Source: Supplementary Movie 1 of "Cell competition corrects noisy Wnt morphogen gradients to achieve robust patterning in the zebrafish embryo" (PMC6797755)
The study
The authors image Wnt/β-catenin signalling in living zebrafish embryos while the anterior-posterior axis forms, and alter this signalling in some cells to test what happens to them and to the embryo.

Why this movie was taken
It is part of the basic description of signalling in a whole, otherwise unmanipulated embryo. The transgenic line Tg(OTM:ELuc-CP) makes a highly destabilised luciferase when Wnt/β-catenin signalling is active, so light output follows signalling with high temporal resolution. Left: dorsal view, luminescence in pseudo-colour over the bright-field image (grey); A is anterior, P is posterior. Centre: colour bar, from black/blue (low) through green, yellow and red to white (high). Right: 3D surface plot of the luminescence intensity, same colours, height is intensity (axis 10442 to 65535), base 275 by 275 pixels. Images every 5 min from 8 to 12 hours post-fertilisation (hpf); no running clock is seen in the two frames checked. Scale bar 200 µm.

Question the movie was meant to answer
Where in the embryo is Wnt/β-catenin reporter activity found, how even is it from place to place, and how does it change over time?

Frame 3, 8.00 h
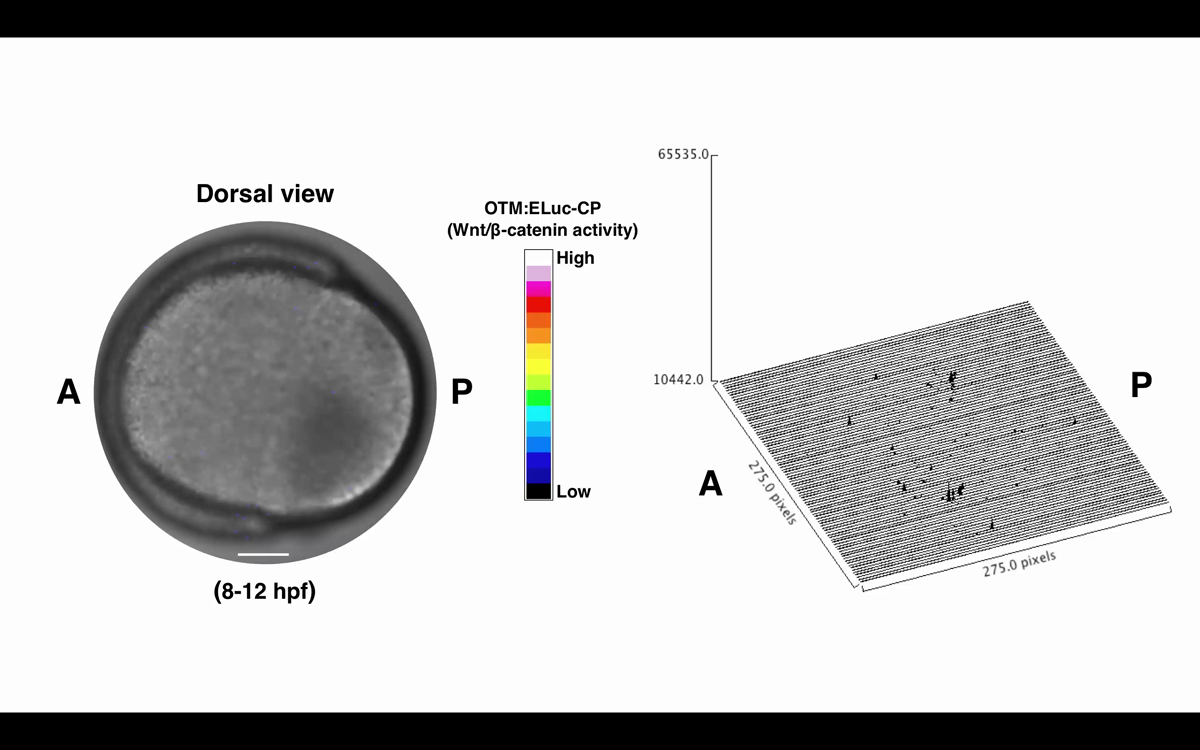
This is a zebrafish embryo in late gastrulation, when a sheet of blastoderm cells spreads over the yolk (epiboly) while cells move inward at its margin and converge dorsally to build the body axis. From other work, marginal cells secrete Wnt8, and antagonists such as Dkk1 and Sfrps protect the future head. The result is graded signalling, high posteriorly and low anteriorly, that helps assign neural tissue to hindbrain and spinal cord rather than forebrain. In receiving cells, Wnt stabilises β-catenin, which joins TCF in the nucleus to drive target genes. Here TCF sites drive a rapidly degraded luciferase, so light follows recent transcription, with a short lag for making and clearing the enzyme. The movie asks whether that activity is a smooth gradient or varies from cell to cell.

At 8 h epiboly is incomplete: the blastoderm ends in a thickened lip on each flank, and uncovered yolk bulges beyond it posteriorly. Reporter output barely exceeds threshold. The few weak points concentrate near the two lips, and the surface plot shows two small clusters on a flat field. That fits early marginal signalling, but isolated points elsewhere could be photon noise, and low light may mean luciferase has not yet accumulated rather than that the pathway is silent.

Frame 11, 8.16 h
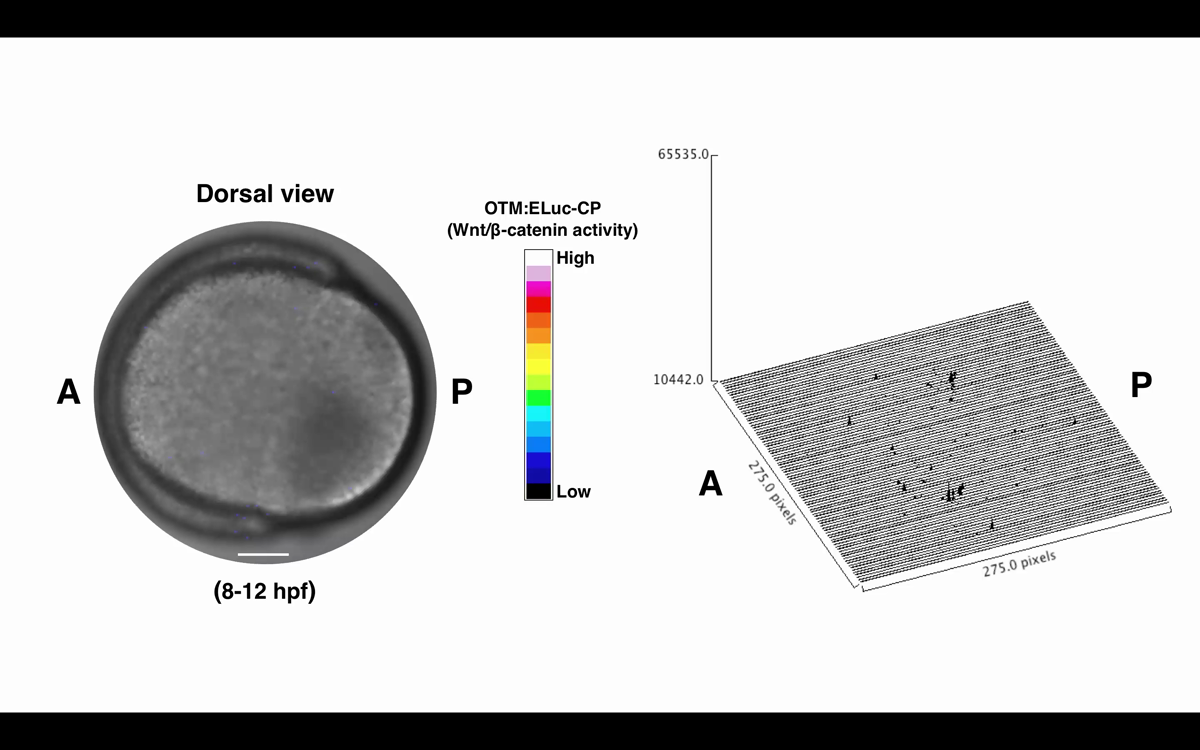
The embryo shows no measurable change in signalling or in epiboly over this interval. Reporter output stays barely above threshold, and the two weak clusters near the blastoderm lips keep the same position and height, as does every isolated point elsewhere.

Such an exact match is unlikely for living cells making a short-lived luciferase, because a new exposure would redraw the photon noise even if Wnt signalling were steady. Most likely the movie is still holding its first exposure, so the sameness cannot be read as stable signalling, nor can it separate true Wnt-responding cells from noise. The blastoderm lips have not moved over the yolk either. From typical epiboly rates, ten minutes should carry them only about 20 µm, so their stillness fits a held image but is weak evidence alone.

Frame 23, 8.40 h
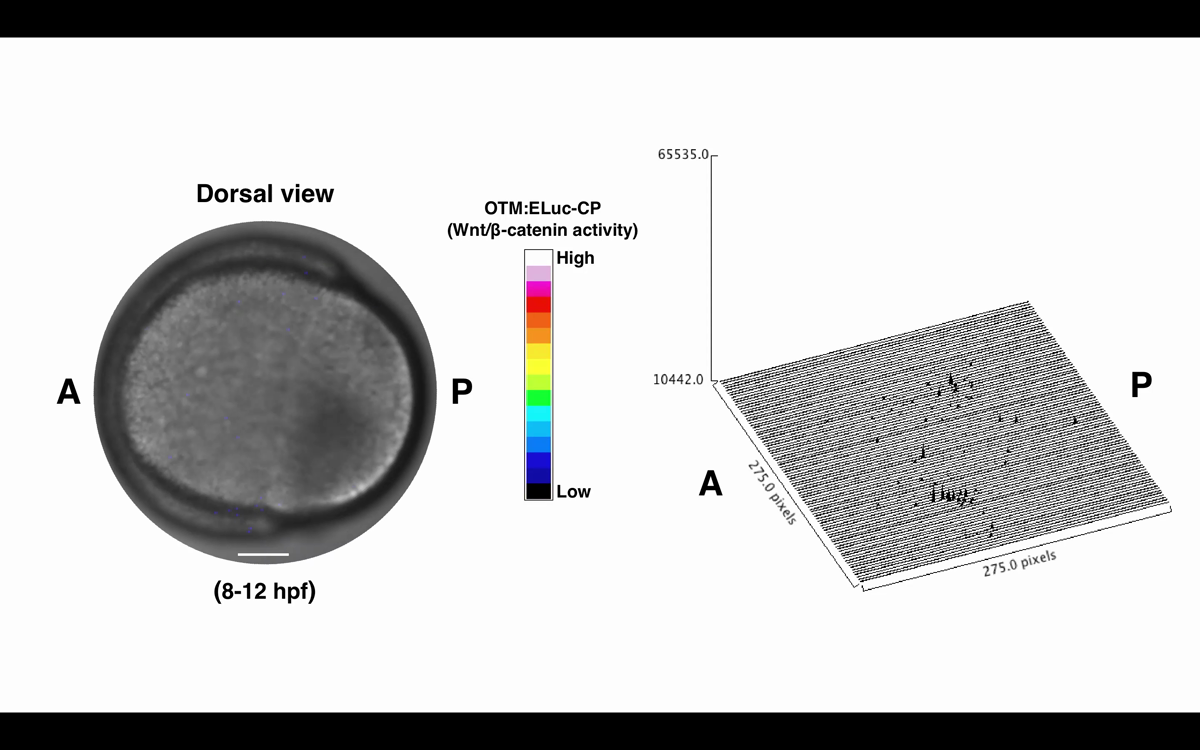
Wnt-responding cells are beginning to stand out from noise at the lateral margins of the blastoderm. The isolated points elsewhere have mostly been redrawn, as expected of a new exposure, yet weak clusters reappear beside both lips. Chance photons would not keep returning to the same two places, so these clusters probably mark real luciferase output from cells near the source of Wnt8. The points lie mostly within about 200 µm behind the leading edge, and one flank now has more of them. With so few photons, that increase and the difference between flanks remain uncertain. The flanks are also seen edge-on, so more cells stack along the line of sight there, which could exaggerate the contrast with the dorsal midline.

Epiboly is advancing, but unevenly: the lip on the flank with more points has moved posteriorly by roughly 25 µm over the yolk, while the other has barely moved, perhaps because the embryo is tilted. The scene was redrawn only once in this interval and pictures were taken 5 min apart, so probably only about 5 min of development has passed since the first image, less than the label implies. Output is still too low to judge a gradient.

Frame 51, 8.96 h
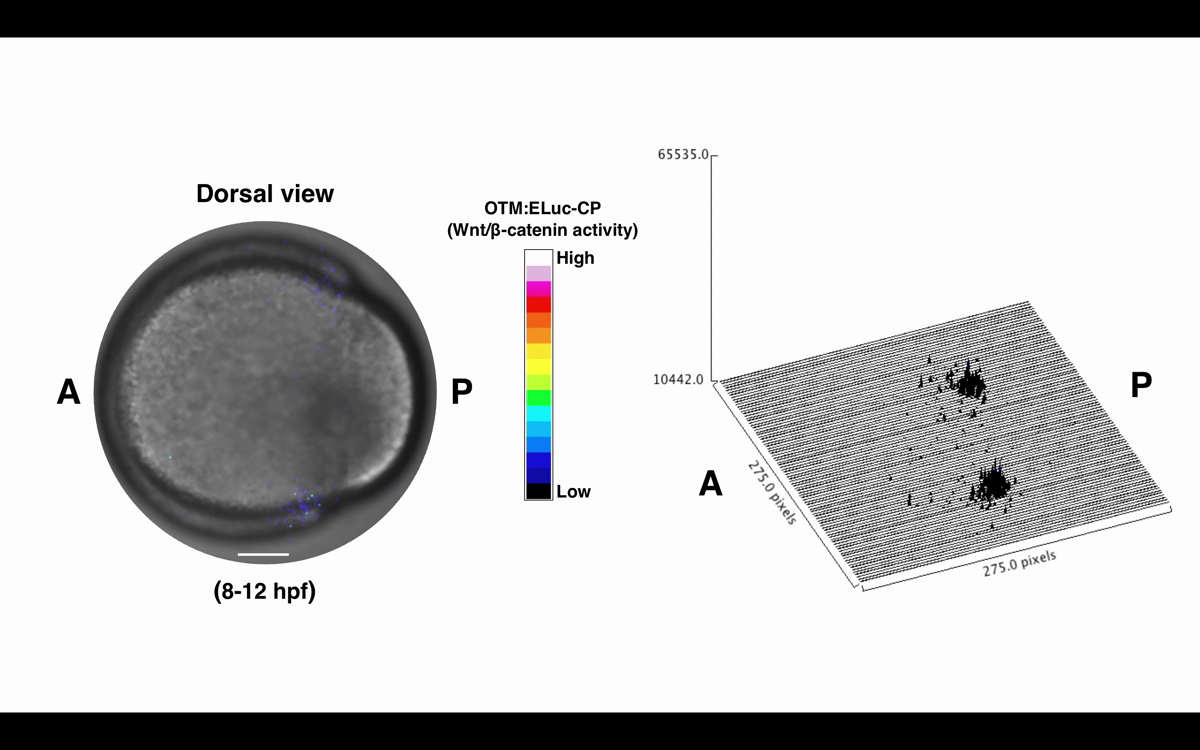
Wnt/β-catenin output is now clearly rising in cells at both lateral margins of the blastoderm. The clusters fill in slowly at first and then grow about 2.5-fold near the end of the interval. The two flanks are briefly about equal around 8.7-8.8 h, but the flank that had more points earlier then pulls ahead and finishes about one and a half times stronger. Because this luciferase is cleared quickly, a sustained rise suggests that transcription from the TCF sites has increased, probably as marginal Wnt8 signalling builds. Crowding of responding cells in the thickening margin could add to it.

The clusters shift posteriorly with the lips as epiboly continues, so signalling keeps its place near the moving margin. The lip on the stronger flank travels roughly 170 µm against about 45 µm for its partner and nearly catches up, so the embryo may be turning slightly, which could also alter how much light each flank shows. Cells farther anterior and along the dorsal midline remain near threshold, although edge-on stacking still favours the flanks. One isolated spot near the head appears early in the interval and stays fixed while the tissue moves, so it is probably a detector fault rather than a Wnt-active cell. Bright points sit beside dim ones, but photon noise could still explain that unevenness.

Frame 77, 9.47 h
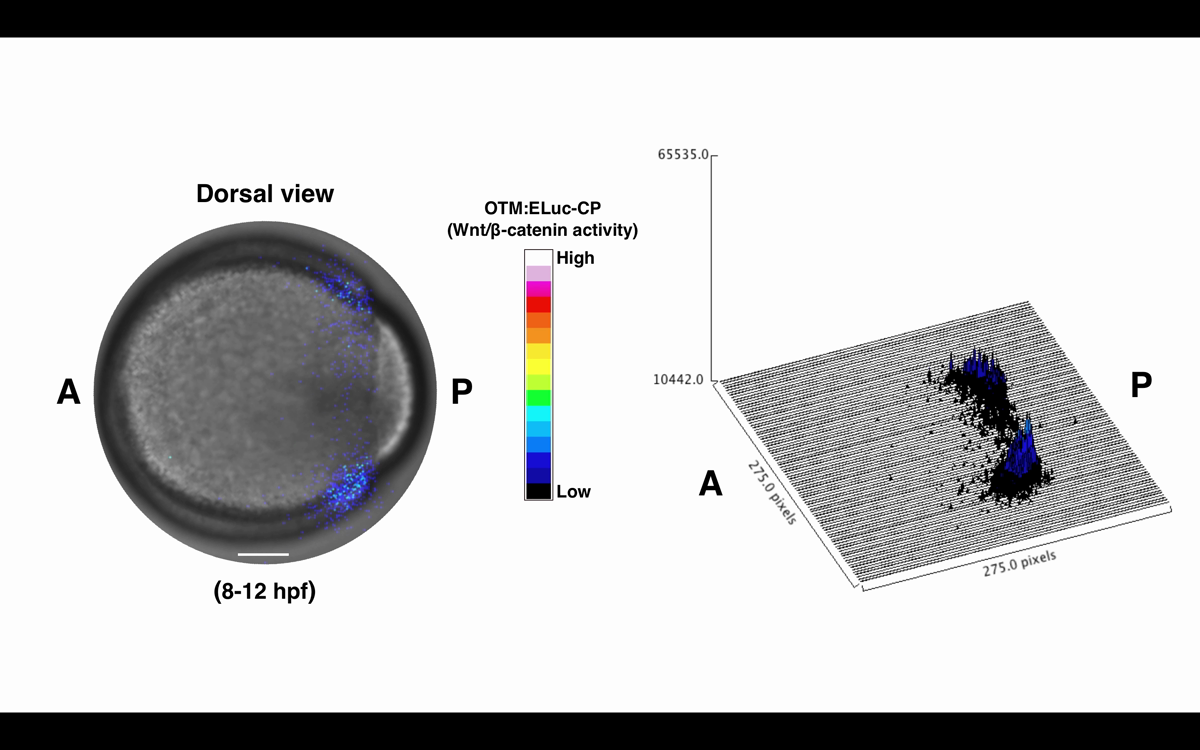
Wnt/β-catenin output is strengthening about eightfold at both lateral margins and is starting to reach from one of them across the dorsal margin. One flank stays about twice as strong as the other throughout. From the weaker flank a thin trail of weak points extends toward the midline, mostly after about 9.3 h, but cells at the midline itself are still close to threshold, so the band is not yet continuous. Converging cells typically move only 1-2 µm per minute, too slowly to carry luciferase along this trail in about half an hour; dorsal marginal cells have probably begun TCF-driven transcription in place.

The near-silent midline fits known dorsal Wnt antagonists as well as thinner tissue along the line of sight. The persistently stronger flank could reflect slight embryo tilt rather than a true left-right difference. The two lips advance unequally, by roughly 180 µm on the stronger flank and 70 µm on the other, shrinking the exposed yolk and probably crowding responding cells. By the scale bar the whole embryo would be about 1.2 mm across, wider than a zebrafish embryo usually is, so these distances may be overestimates. Anterior cells remain near threshold, so activity is clearly posterior, but noise still obscures cell-to-cell variation.

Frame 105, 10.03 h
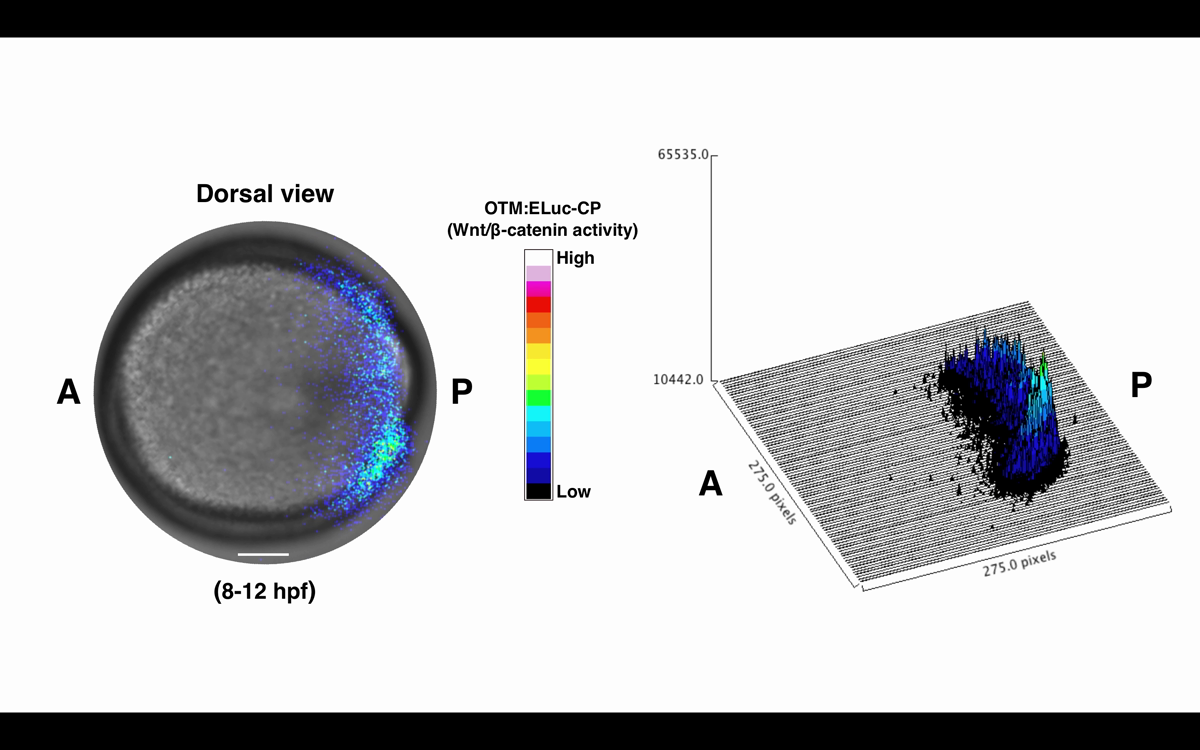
Wnt/β-catenin output has become a continuous band around the closing margin, strongest near the leading edge and thinning anteriorly. This is the first clear sign of a posterior-to-anterior gradient. Total output climbs about fivefold, gathering pace throughout. Most of the gain comes from the dorsal midline region, which goes from near threshold to about half of all the light, while the stronger flank roughly doubles and the weaker one nearly quadruples. Dorsal midline cells have therefore joined the band, so their antagonists do not keep them silent, although one side still holds the peak.

Epiboly is nearly complete: only a sliver of exposed yolk remains in view. As the margin narrows, both flank clusters move toward the midline, probably carried with the tissue. Crowding of responding cells could raise light per area, but continued Wnt8 signalling probably adds transcription too, since the rapidly cleared luciferase needs constant renewal. The peak now lies inside the flank's edge, which weakens the earlier idea that edge-on stacking explains the pattern. Bright and dim points remain intermixed, but individual cells cannot be followed.

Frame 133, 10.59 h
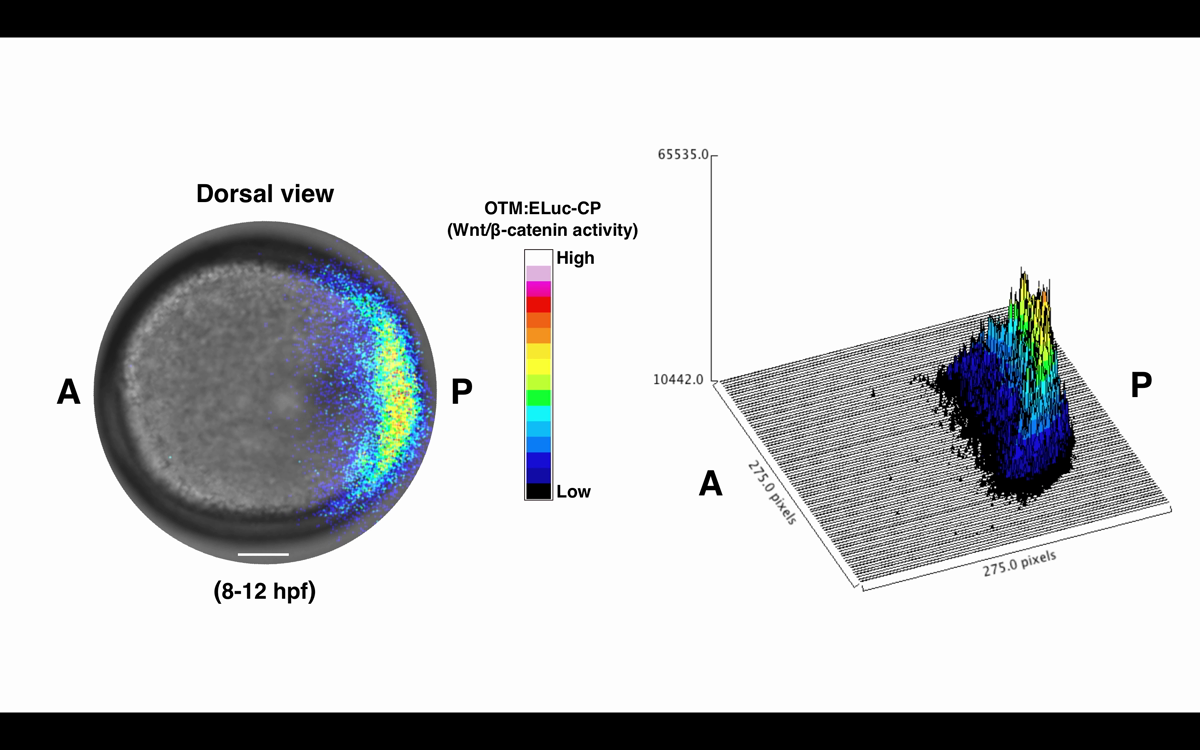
Wnt/β-catenin output is consolidating into one strong posterior domain across the midline, where the tailbud normally forms at this stage. The last visible yolk is covered by about 10.4 h as epiboly finishes, close to the 10 h expected (PMC8481280). The stronger flank rises by about a third and then levels off after 10.4 h, while the other side grows by about three-quarters and the midline region more than doubles. The tallest peaks rise from under half to about two-thirds of scale. The flank difference disappears as the margin closes, so it probably reflected uneven closure or tilt rather than a left-right signalling bias.

The margin's merging brings responding cells together, but midline output keeps rising after the yolk is covered, so renewed TCF-driven transcription probably contributes. In other work, Wnt8 and Wnt3a maintain tailbud progenitors. The anterior limit of detectable output at the midline also moves headward, by roughly a tenth of the embryo's length. This could be real spread, or weak signal rising above the display threshold as the whole gradient grows. A bright core now fades anteriorly over several hundred micrometres, strengthening the case for a graded pattern. Bright and dim points still mix within it, but cell differences and photon noise remain inseparable.

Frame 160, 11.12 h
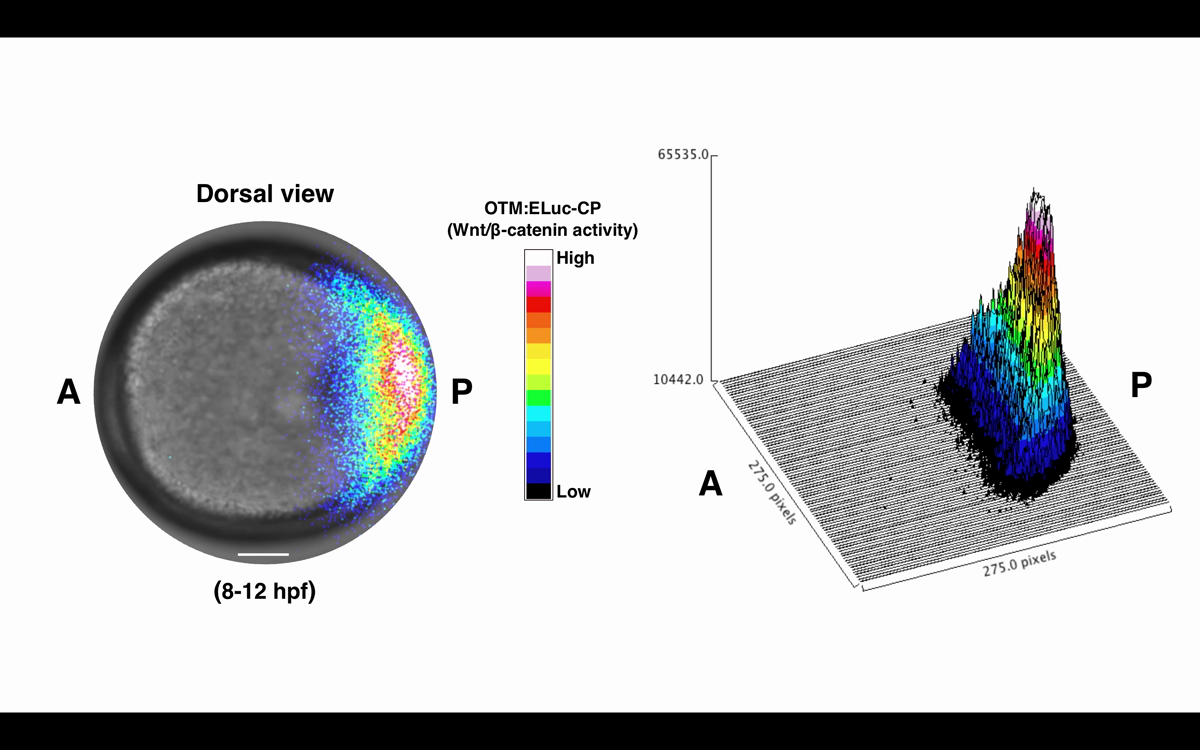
Wnt/β-catenin output is now concentrating into a single peak near the midline of the forming tailbud, while the shoulders on both flanks also strengthen. The peak climbs without a clear pause and reaches the top of the scale by 11.12 h. Dorsal convergence and tailbud thickening probably pack more responding cells there. Simple redistribution should drain the flanks, however, so their rise suggests that TCF-driven transcription is increasing too. In other work, Wnt and Brachyury-family factors reinforce each other in posterior progenitors (PMC12157472), which could sustain such growth.

The flanks no longer match: the one that was weaker during epiboly gains nearly half again while the other gains only slightly, and the peak settles a little to the side of the gaining flank. A side that first leads and then lags is more easily explained by the embryo turning or tilting than by a fixed left-right difference in signalling. The anterior limit of detectable output barely moves, so the gradient steepens rather than spreading toward the head. It falls to near threshold within roughly 400 µm of the peak, and cells farther anterior stay low. Averaged over many cells, this gradient looks fairly smooth, but fine unevenness remains unresolved. The highest values may be clipped, hiding further increases.

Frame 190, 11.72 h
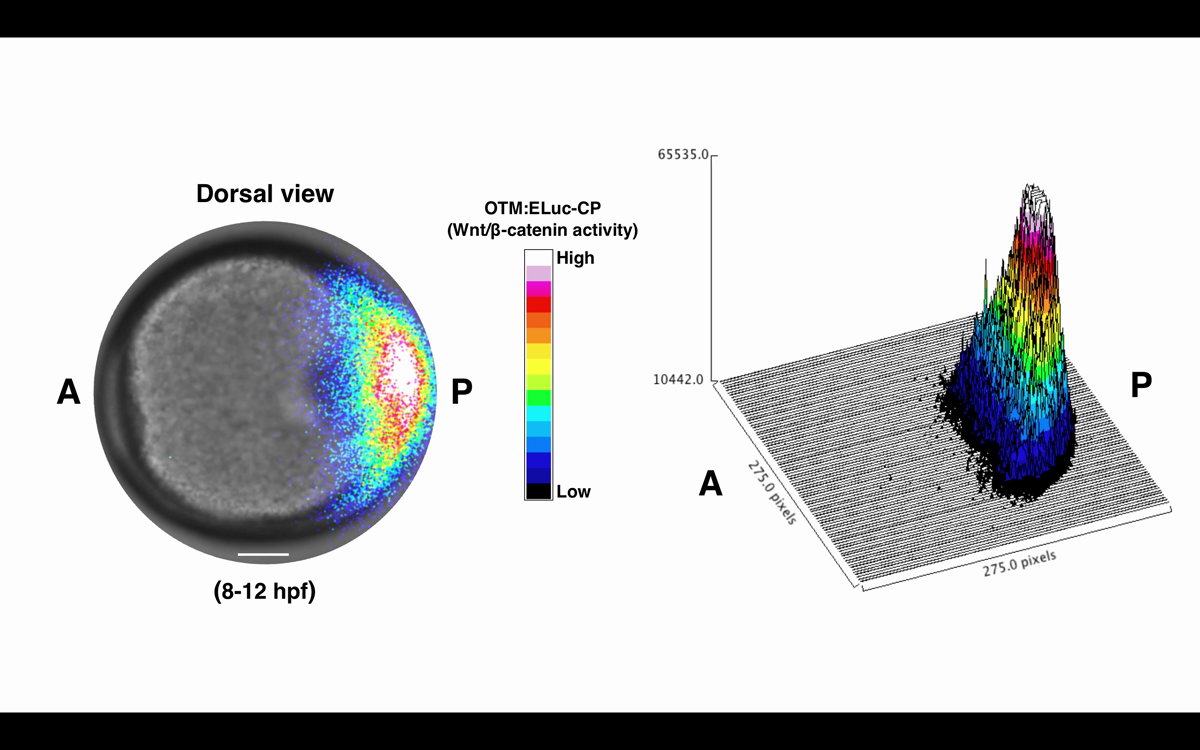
Wnt/β-catenin output in the tailbud rises a little further, mainly by broadening its strongest domain, and then stops growing. The midline peak, which had just reached the top of the scale, widens into a flat-topped plateau by about 11.4-11.5 h. The flat top indicates clipping, so the core may still be rising unseen. The unclipped shoulders on the flanks level off at about the same time, however, so the slowdown outside the core is probably real. Because the luciferase turns over quickly, persistent light requires continued TCF-driven transcription, probably in tailbud progenitors, although further cell packing could have widened the plateau too.

The anterior limit of reporter output stays nearly fixed, leaving cells nearer the head at threshold and the flank-to-midline contrast intact. The lone spike on one shoulder at the end is probably noise rather than a cell switching on. Meanwhile the embryo's anterior outline draws inward and flattens, mostly on the side opposite the off-centre tailbud peak. The head rudiment may be forming there; its position relative to the peak also suggests that the body axis lies slightly askew in this view, which would make the two flanks look unequal. The posterior-high gradient is clear at tissue scale; cell-to-cell evenness remains unresolved.

